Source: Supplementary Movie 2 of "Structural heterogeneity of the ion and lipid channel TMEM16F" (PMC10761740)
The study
TMEM16F is a calcium-activated membrane protein, built from two identical subunits, that works as an ion channel and moves phospholipids between the two membrane leaflets. The authors use atomic force microscopy (AFM), in imaging and pulling modes, plus electrical recordings, to study its structure and mechanics.

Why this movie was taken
It is a high-speed AFM test of calcium on one purified mouse TMEM16F dimer, in a soybean lipid membrane on mica. There are no cells and no fluorescence: a sharp tip scans the surface in liquid at 24-26 °C, and colour is height (brighter is higher). The tip sees the intracellular face. Imaging starts in calcium-free buffer with EDTA; CaCl2 is then added to about 2 mM, marked by an on-screen label. Both panels show the same recording, left on a 6 nm height scale, right on a 2 nm scale. A title card comes first. 3.64 frames/s for frames 1-300, then 5 frames/s; 0.375 nm per pixel; scale bar 10 nm. The clock is in seconds; its zero point is not stated.

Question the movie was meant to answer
Does the surface of the protein or of the surrounding membrane differ before and after calcium is added, and if so where and when?

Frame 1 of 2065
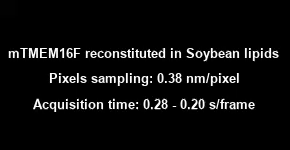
TMEM16F is a homodimer whose two subunits, known from other work to have ten transmembrane helices each, both carry their own calcium sites and a lipid-facing groove. When cytosolic calcium rises, its ions bind among the helices beside the groove and rearrange them, letting ions cross and phospholipid headgroups slide between leaflets. In platelets this exposes phosphatidylserine, which supports clotting. Structures of TMEM16 scramblases also show the nearby bilayer bending or thinning, so the response may lie in the lipids as much as in the protein.

Here one purified mouse dimer sits in soybean lipid on mica with its cytosolic face toward the tip, so changes in its cytosolic domains or in the height of the surrounding membrane should be detectable. At the 0.20–0.28 s per frame given on the card, single ion passages and lipid flips are too fast to follow; only lasting or slow rearrangements will show. Calcium can also bridge anionic lipids and mica, so a membrane change need not come from channel activation.

This frame is only the title card, so it shows neither protein nor membrane. By the protocol, the dimer should begin calcium-free in EDTA, presumably with its grooves closed.

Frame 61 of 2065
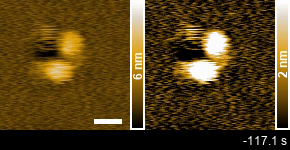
The calcium-free dimer is now visible, with its two subunits' cytosolic domains most likely forming the two lobes that rise from the membrane about 10 nm apart. The lobes are unequal, roughly 3.3 nm for the lower and 2.7 nm for the upper, so two chemically identical subunits do not present the same surface here. A lower bridge joins them on one side. On the other, the surface between and beside them sinks about 1 nm below the surrounding bilayer, over roughly 8 nm.

The groove presumably has no calcium bound, so if this dip is real membrane, TMEM16F may already thin or bend the lipids at rest. In a fungal relative the bilayer bends with or without calcium (PMC6355197), but one set of mouse TMEM16F nanodisc maps showed no obvious distortion (PMC6414204). A small packing defect beside the protein or tip-feedback undershoot could also produce it, and its one-sidedness argues against a simple symmetric effect of two identical subunits.

At the dip's far edge, broken streaks suggest something mobile, perhaps a flexible protein segment or loose lipid, shifting between scan lines. The distant bilayer is flat. This is only the first view, so whether these features persist before calcium is untested.

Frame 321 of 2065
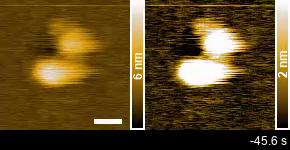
TMEM16F keeps the same basic arrangement for about 70 s before calcium: two cytosolic lobes stay paired, joined by a low bridge, and the depression holds its place on one side of them. The dip stays about 1 nm deep with brief shallower spells and no trend until the last two seconds, so it is a lasting feature of this dimer's calcium-free state: probably locally thinned or bent bilayer, though a trapped packing defect remains possible. The upper lobe stays lower than its partner, near 2.6-2.9 nm against 3.1-3.6 nm.

The cytosolic domains are less rigid. The lower lobe alternates between compact and broad outlines, and streaky material keeps reappearing at the dip's far edge, consistent with flexible segments or loose lipid moving under the tip.

In the last two seconds the lower lobe grows to about 4 nm and broadens, the dip becomes shallower, and both lobes trail ragged tails along the scan line. The tails suggest brief loss of tracking, but the upper lobe gains little height, so a real change in the lower cytosolic domain is not excluded. Frames are still recorded at the slower rate, so faster scanning cannot explain it. The tails point away from the dip, which weakens the earlier undershoot explanation.

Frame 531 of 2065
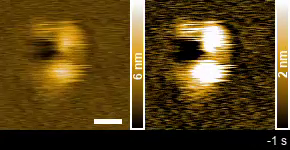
Still calcium-free, the TMEM16F dimer swings to a new orientation mainly in one step. The line joining its two cytosolic lobes turns by about 20° between -35.7 and -34.6 s, just as the recording changes to faster scanning, then wanders and ends near 4-8°, about 30° from its earlier direction. Spacing stays near 10-11 nm, so this is whole-dimer rotation rather than subunits separating. The coincidence suggests that the tip pushed it. Free membrane proteins rotate in microseconds, so this one is probably held by the mica or by packed lipid.

The streaky far-edge material swings in the same sense and the dip stays beside the dimer, favouring features tied to the protein. The dip shrinks to about 0.4 nm after the switch, then recovers to 0.7-0.9 nm, no deeper than at the start, so its depth varies strongly without calcium.

A low, diffuse skirt, some tenths of a nanometre high, now comes and goes around the outer side of the lower lobe. The low ground around the dimer roughly doubles, from about 40 to 75-90 nm² with brief peaks near 140 nm². This faster-scan stretch is therefore the fair baseline for any later membrane rise.

The tall, elongated lower lobe noted earlier shrank within about 10 s, making it a transient. The clock is nearing zero, probably the calcium addition.

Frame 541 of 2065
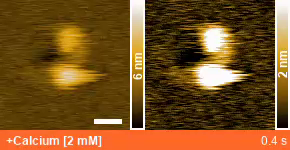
TMEM16F has just passed the calcium mark (0.4 s) without a surface response that can be credited to calcium. The dimer keeps its two cytosolic lobes, the low bridge and the dip on one side, and the distant bilayer stays flat. Two changes came first: by -0.2 s, still unlabelled, the streaky material at the dip's far edge had largely disappeared and the dip looked shallower. Both fit the mobility of loosely held lipid or protein segments already seen without calcium.

The movie goes black between -0.2 and 0.4 s, so views on either side of the addition are not shown as one unbroken series, although the clock runs on. After that break the lower lobe has lost the low, diffuse skirt on its outer side and draws out into a pointed tail. Calcium could have settled a flexible cytosolic region there, but the skirt came and went before, and the tail resembles the earlier loss of tracking. The ions may also not yet have mixed and outcompeted EDTA at the protein. Persistence over the coming seconds is the real test.

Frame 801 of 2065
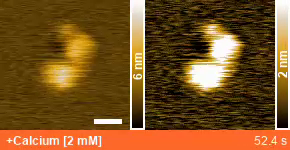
TMEM16F's first clear change after calcium is another swing of the whole assembly, not subunits moving apart. The line joining the two cytosolic lobes jumps by about 20° between 4.4 and 5.2 s, and by 9.2 s lies near 35-40°, with the dip turning too. This is close to the orientation the dimer held for its first 80 s, so it has returned to an earlier resting position. Lobe spacing stays near 11-11.5 nm. Calcium may have altered its contact with lipid or mica, but the similar swing before calcium keeps the tip as an alternative.

A low apron, a few tenths of a nanometre high, appears on the side away from the dip at 5.2-6 s and again around 27-30 s, then fades each time. It reaches more of that flank than the pre-calcium skirt, but it does not yet last.

From about 15 s the bridge between the lobes stands near 1.6 nm, against about 1.3 nm before calcium. The upper lobe rises to 3.1-3.4 nm at about 13-29 s and then drops back to 2.7 nm, so that change is a transient. The lower lobe's pointed tail was transient too. A small raised patch usually sits beyond the upper lobe at the dip's edge.

The dip becomes narrower and shallower by 43.6-52.4 s, still within its earlier variability. The distant bilayer stays flat, with no sign of widespread calcium-induced remodelling.

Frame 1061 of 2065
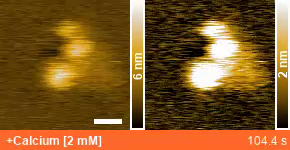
The bilayer beside TMEM16F now shows the first lasting surface change beyond anything seen before calcium. A low, diffuse rise settles on the side opposite the dip from about 78 s: what shows near the lower lobe at 61.2 s is no larger than the pre-calcium skirt, and little is present at 70 s, but from 78 to 95.6 s it covers about 90 nm² of that flank, several times its usual baseline extent, and by 104.4 s it spreads about 15 nm outward. It stands only about half a nanometre above the membrane, too low for another folded cytosolic domain, so it is probably lipid that has thickened, bent or lifted from the mica. A flexible segment sampled intermittently by the tip remains possible, though less likely over this width.

The delay exceeds what calcium binding itself should need, suggesting slow lipid reorganisation, driven by TMEM16F or by calcium bridging lipids. Its position at the dimer favours a protein link, but its final spread rests on one view.

The protein changes over the same stretch. The upper cytosolic lobe leaves its usual 2.6-2.7 nm at about 81 s and fluctuates around 3 nm, reaching 3.2 nm at 104.4 s, while the lower lobe barely changes; a cytosolic domain may be shifting or being lifted with the membrane. The bridge stays near 1.7-1.9 nm. Spacing and orientation are kept and the dip persists, about half its starting depth. The patch beyond the upper lobe flickers, then stands taller at 104.4 s.

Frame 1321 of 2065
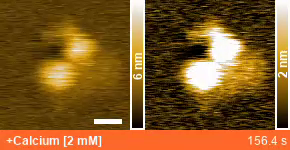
The upper cytosolic lobe of TMEM16F climbs to 3.6-4.1 nm by 105-110 s and, after a partial dip to about 3.4 nm, ends near 3.7 nm at 156.4 s. It now matches the lower lobe, which stays at 3.5-3.9 nm, so a dimer that had been clearly unequal has become nearly even. This exceeds its pre-calcium range of about 2.4-3.2 nm and affects one subunit, which tip wear or a change in overall scale would not do. A rearranged or tilted cytosolic domain, or a domain lifted by the membrane beneath it, could explain it.

The bilayer holds its low rise for another 50 s, so the broad spread at 104.4 s was not a one-off. The rise stays on the side away from the dip while its outline keeps shifting: it hugs the lobes at 113-122 s, reaches past the lower lobe at 138.8 s, and spreads widely again at 147.6 and 156.4 s, covering about 210-240 nm². A soft, fluctuating region anchored at the dimer fits loosened or bent lipid better than a folded domain. Whether scrambling or calcium bridging drives it remains open, and one dimer without a lipid-only control cannot decide.

The lobes keep their orientation and roughly 12 nm spacing. The dip nearly fills between about 110 and 140 s, to some 0.2 nm, then partly reopens to 0.4-0.5 nm. The patch beyond the upper lobe becomes streaky and partly merges with that lobe, which again suggests a mobile segment or lipid.

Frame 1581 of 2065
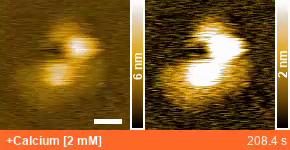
The low rise beside TMEM16F is no longer confined to the side away from the dip. It forms a broad, curved-edged apron there at 165-174 s, appears below the lower lobe by 182 s, then wraps onto that lobe's outer flank from 190.8 s. By 208.4 s it covers about 250 nm², surrounds most of the lobe and reaches roughly 10 nm into the bilayer. A region that redistributes around the protein over tens of seconds fits lifted, thickened or bent lipid better than a folded domain. Scrambling that unbalances the leaflets could cause it, but so could calcium-altered adhesion to mica.

The upper lobe keeps its new height, about 3.6-4.2 nm, and is often slightly taller than the lower one, so the evened-out dimer is a lasting state rather than a passing fluctuation. The two lobes stay about 12-13 nm apart in a similar orientation. Their bridge stays above its pre-calcium level and is highest, a little over 2 nm, at 199.6-208.4 s, perhaps because the underlying membrane has risen, though subunit rearrangement is not excluded. The dip stays shallow, about 0.2-0.35 nm in most views, and ends as a narrow slit, while the patch beyond the upper lobe becomes taller and broader. Whether this shallowing lasts is unknown. The distant bilayer remains flat, so the response is still local.

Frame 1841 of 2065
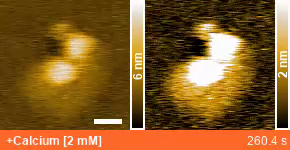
The bilayer beside TMEM16F stays raised but keeps redistributing, now farther out and over a larger area, growing from about 250 to 340 nm². The rise draws toward the lower lobe's outer flank by 226 s and sends a tongue roughly 20 nm from that lobe, to the image edge, at 234.8 s. It pulls back by 242.8 s, forms a rounded patch at 251.6 s, sends out a similar tongue again at about 255-257 s, and shifts beneath the lobe by 260.4 s. A loose protein segment could hardly cover that area. Single lipids diffuse far faster than this, so the shifting border probably reflects collective lipid thickening, bending or detachment from mica, pinned at the dimer. Because the tongue meets the edge, its full extent is unknown. Calcium-driven scrambling and altered adhesion remain unresolved.

The upper lobe remains as tall as the lower, mostly 3.4-4.2 nm. The bridge peaks near 2.4 nm at 226 s and falls back, but to about 2 nm, still well above its calcium-free level of 1.3 nm; the peak is transient while the raised level lasts. The lobes remain about 11-13 nm apart. The dip reopens to about 0.5-0.7 nm, over half its starting depth, so its earlier near-filling did not last. The patch beyond the upper lobe blurs, reforms and ends small, confirming its mobility.

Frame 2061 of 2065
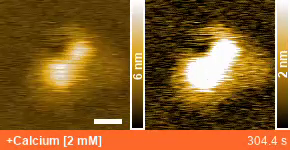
The bilayer beside TMEM16F stays raised to the end of this recording, one of two lasting differences from the calcium-free state. The rise is at its largest around 262-270 s, roughly 400 nm², and widens along the dimer's dip-opposite flank by 267.6 s. It spreads to both sides of the lower lobe at 274.8 s, then draws closer and shrinks to about 300 nm², looking fainter beneath that lobe by 304.4 s. It never settles into one shape, consistent with lipid fluctuating around a pinned protein.

The other lasting difference is in the protein: the upper cytosolic lobe still stands at about 3.5-4 nm, level with its partner, where it was clearly lower before calcium. The lobes remain about 11-12 nm apart until the end, when they briefly merge under the tip at 304.4 s. Their bridge rises at 282.8 s, falls at 290 s and peaks near 3 nm at 297.2 and 304.4 s. Scan streaks at 297.2 s and these swings argue against one locked position, yet even the lower views stay above the calcium-free level. Flexible cytosolic segments or lifted membrane could cause this. The dip deepens again to about 0.8 nm near 267-275 s and at 290 s, then ends small and shallow. The patch beyond the upper lobe links to it as a strand, then loosens into a diffuse cap.

Calcium thus precedes a slow, local response of both membrane and protein; scrambling or lipid-mica adhesion could explain the rise, and one dimer cannot decide.

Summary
TMEM16F is a dimer known from other work to bind calcium within each subunit, opening pathways for ions and lipid headgroups. Here one dimer in soybean lipid presents two unequal cytosolic lobes (about 3.4 and 2.7 nm high), a low bridge and a depression on one side, all present without calcium. During the calcium-free baseline of about two minutes the lobes fluctuate, and the assembly swings by about 20° in one step at -35 s, when scanning speeds up. A low skirt then comes and goes beside the lower lobe.

After the calcium label appears near 0 s, the dimer swings back to its first orientation at about 5 s and keeps it. A low membrane rise appears briefly at 5-6 s and around 27-30 s, lasts from about 78 s opposite the dip, and spreads about 15 nm by 104 s. It reaches the image edge at 235 s, peaks near 400 nm² around 265 s and persists to 304 s. The upper lobe begins to rise at about 81 s and by 105-110 s stands about 1 nm taller, level with its partner, to the end. The bridge is raised from about 15 s. Spacing grows little, from 10-11 to about 11-13 nm. The likeliest reading is slow, local reorganisation of lipid and of one cytosolic domain in a dimer that stays together.

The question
Yes, both surfaces differ after calcium, though the movie cannot prove that calcium is the cause. The surrounding membrane carries a low rise beside the dimer, lasting from about 78 s (frame 929) and clear at 104.4 s (frame 1061), 208.4 s (frame 1581) and 260.4 s (frame 1841). It stands about half a nanometre high and covers 250-400 nm² late on, against a calcium-free skirt of about 75 nm² with peaks near 140 nm² at the same scan speed. The rise at 61.2 s is still within that range. The distant bilayer stays flat.

The protein differs too. The upper lobe goes from about 2.7 nm (frames 61-535) to about 3.5-3.9 nm after 105 s (for example frames 1321, 1581 and 2061), while the lower lobe mostly stays at 3.5-3.8 nm. The bridge rises from about 1.3 to 2 nm, with large swings. Rotation and dip changes occurred beforehand; the dip nearly filled at 110-140 s and in most views from 160 to 208 s, but later reopened.

One dimer, without calcium removal, a lipid-only control or an equally long calcium-free recording, cannot show that calcium or channel activation caused these changes. In the paper's other movie, of another dimer kept in 2 mM calcium, no comparable rise shows in about 140 s, so calcium and protein together need not produce it in every case.

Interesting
The membrane rise lasts from over a minute after calcium and never settles. Scrambling could unbalance the leaflets, or calcium could alter lipid–mica adhesion. I am fairly sure of the rise, unsure of its cause. Protein-free bilayers, calcium-site mutants, EGTA washout and another support would separate these, alongside long calcium-free recordings.

Only one lobe gains height, evening out an unequal dimer as the rise spreads. Published calcium-bound TMEM16F structures include asymmetric dimers (PMC12327946), so the two subunits need not act together. The height change is fairly certain; whether the domain refolds, tilts or is lifted by lipid is open. Tracking lobe heights on many dimers, with one subunit mutated at its calcium site, would test this.

The depression exists before calcium and stays on one side. It could be membrane already thinned at one subunit's groove, or a trapped packing defect. Structural work disagrees: one study of mouse TMEM16F in nanodiscs found no obvious distortion (PMC6414204), whereas membrane thinning near its closed pathway is also reported (cited in PMC9095706). I am confident that the dip recurs but not of its identity. Imaging many dimers in lipids of different chain length, and comparing with calcium-free cryo-EM in nanodiscs, would help.

The dimer turns in sudden steps between two resting orientations, one step coinciding with faster scanning. That suggests a tethered dimer pushed by the tip; varying tip force would test it.

